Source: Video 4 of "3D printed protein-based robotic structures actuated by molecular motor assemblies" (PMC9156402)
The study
The authors 3D print microscopic structures from a bovine serum albumin (BSA) hydrogel, coat them with a crosslinked network of biotinylated actin filaments, add preformed rabbit skeletal muscle myosin II filaments with ATP, and test what the motors do to the structures. It is a cell-free system; no living cells are filmed.

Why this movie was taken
It tests a larger structure made by joining several V-shaped hinge units into a zigzag. Each V has two stiff arms and a soft joint; the connections between neighbouring Vs are stabilised, so the design permits folding only at the bottom joints. The text describes a zigzag of six V units; whether this file shows that same version is unsure. Red is fluorescence of the hydrogel itself; the actin and myosin are apparently not shown. Contraction experiments of this type used 0.5 mM ATP, with confocal imaging begun immediately after adding the myosin filaments. Single panel; printed clock 0 to 4 min over 6 frames (exact interval not stated). Scale bar 20 µm.

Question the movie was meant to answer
Does the zigzag change shape or position after myosin and ATP are added, and if so, which parts, how and when?

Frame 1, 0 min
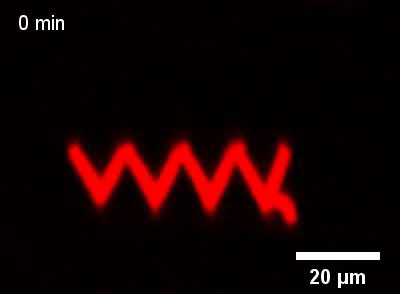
This is a cell-free contractile machine: a printed albumin hydrogel skeleton carrying a coat of crosslinked actin filaments, with muscle myosin II as its motor. Myosin II filaments carry heads at both ends, so they can bind neighbouring actin filaments and, by hydrolysing ATP, slide them past one another. Crosslinks turn that sliding into tension across the network, and the biotinylated coat should pass it to the gel. The stiff arms should resist bending, so strain should collect in the soft bottom joints and draw each V's arms together, while the stabilised top connections hold. The experiment asks whether many small hinges driven this way add up to shortening of the whole chain.

At 0 min the chain is still extended. Four V units are recognisable, fewer than the six described, spanning about 50 µm, and the first three stand open at similar angles of roughly 55–60°, with straight arms, so there is no clear folding there yet. The last unit differs: its outer arm is steeper, so it starts at about 45°, and a short hooked piece of gel projects from its joint. Free-standing V units in the study's own V-unit movie carry the same piece at the foot of one arm, and that arm stays put while the other swings in. The hook is therefore probably a built-in foot that anchors this end of the chain, leaving the other end free. Only the gel fluoresces, so actin and motor activity must be inferred from its shape.

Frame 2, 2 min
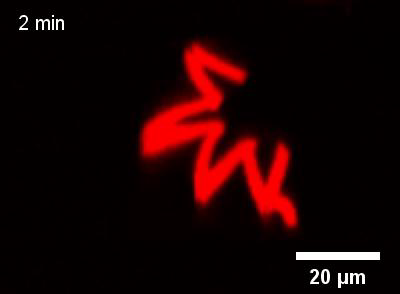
Myosin tension has probably closed the soft joints, and the chain has curled up instead of shortening in a straight line. The first and third Vs narrow from about 57° to roughly 35° and 30°, and the second has closed furthest, probably below 20°, while the two top connections nearest the fixed end stay near 60–65°. Closing one side of a zigzag while the other side holds its angle must bend it: bottom joints fan outward, top connections gather inside, and each fold adds rotation. The free end has therefore swung through about 145°, bringing the ends from 50 to about 20 µm apart.

The connection between the first two Vs has opened toward 80–90°, and some arms bow, so stabilisation is imperfect. The second V's swollen joint may partly reflect motion or tilt, making its angle uncertain.

The last V folds too, from about 45° to 30°, but only one side moves: its inner arm pivots about 12–15° toward the outer arm, which holds its direction, and the hooked foot does not shift. This is what a hinge with one anchored arm should do, and it turns the rest of the chain with it.

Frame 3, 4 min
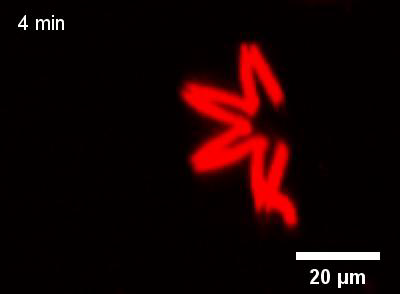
The soft joints have kept closing in all four Vs, and the chain has curled into a compact fan. The first three Vs narrow to roughly 20°, 15° and 15° while their arms keep about the same length, so the gel is folding rather than shrinking, as expected if myosin keeps pulling on the actin coat. The free end turns only about 30–35° more, bringing the ends to about 10 µm apart. This slowing probably reflects arms nearing contact and rising elastic resistance, though loss of motor activity could contribute.

The last V closes by about as much again, from about 30° to 15–20°, its inner arm pivoting while the outer arm and hooked foot stay put. Its hinge therefore works at a steady pace with one side anchored, while the free Vs fold fast first and slower now.

The connection between the first two Vs returns to about 65°, matching the others. The bowed arms straighten and the second joint sharpens, suggesting that earlier distortion was a transient elastic strain or tilt. Without a motor-free control here, myosin's role remains inferred.

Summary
This cell-free machine couples an actin coat to a printed albumin skeleton, and added myosin II filaments can use ATP to slide the crosslinked filaments and build tension. Stiff arms resist bending, so the tension should close the soft bottom joints. At 0 min four Vs form an extended chain about 50 µm long, the first three open at roughly 55–60° and the last, which carries a hooked foot, at about 45°. By 2 min the first three have narrowed to about 35°, below 20° and 30°, the last to about 30°, and the free end has swung through about 145°. By 4 min all four stand at roughly 15–20° and the chain is a compact fan, its ends about 10 µm apart. Bottom joints have spread from about 13 to 17–18 µm apart while top connections gathered from 13 to about 5 µm. One-sided folding therefore becomes curling rather than straight shortening. Arm lengths barely change, so the gel folds without general shrinkage. From 4 to 10 min the V angles change by only a few degrees and the free end turns about 15° more, so the fold holds without springing back. The last V's outer arm and foot stay put throughout, probably attached to the substrate.

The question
Yes. The zigzag changes both shape and position: its bottom joints close, its arms keep their length, and its free side curls around the stationary end. The first three joints do most of their closing between 0 and 2 min, the last V closes by about 15° in each of the first two intervals through its inner arm alone, and folding is nearly complete by 4 min. The top connections hold far better than the bottom joints, although the first one opened to about 80–90° at 2 min before returning to about 65°. The frames answer how the shape changes clearly. The cause is answered only partly, because actin, myosin and a motor-free control are not shown. Other movies of the study support it: V units in an array stay open until 0.5 mM ATP is added, then close, and releasing caged ATP over part of a printed arm is followed by folding.

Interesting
1. The fixed-end V folds at an even pace while the free Vs fold fast, then slowly. It starts narrower and has one anchored arm, or motors may bind unevenly. The difference rests on two intervals, so confidence is moderate and the cause uncertain. Label myosin, image faster and compare free chains with chains tethered at either end.

2. The first top connection opens to about 80–90° and recovers, which suggests unequal tension loading and then releasing an elastic gel. Out-of-plane tilt could mimic this, so confidence is moderate to low. Fast z-stacks would separate them. Stopping the motors mid-fold would show whether the strain springs back; blebbistatin inhibits rabbit skeletal myosin but is destroyed by blue light (PMC4886532), so the imaging light matters.

3. Free-end rotation slows from about 70° per minute to about 17°, then to 2–3° per minute after 4 min. Motors may be stalling against bent joints, arms may be touching, or motor activity may be fading. The plateau is clear, its cause is not. In the study's V arrays, raising ATP from 0.5 to 4 mM partly reopened the Vs and washing back to 0.5 mM closed most again. The same switch on this chain would show whether motors actively hold the fold; softer joints or regenerated ATP at 0.5 mM would test stalling against fuel loss.

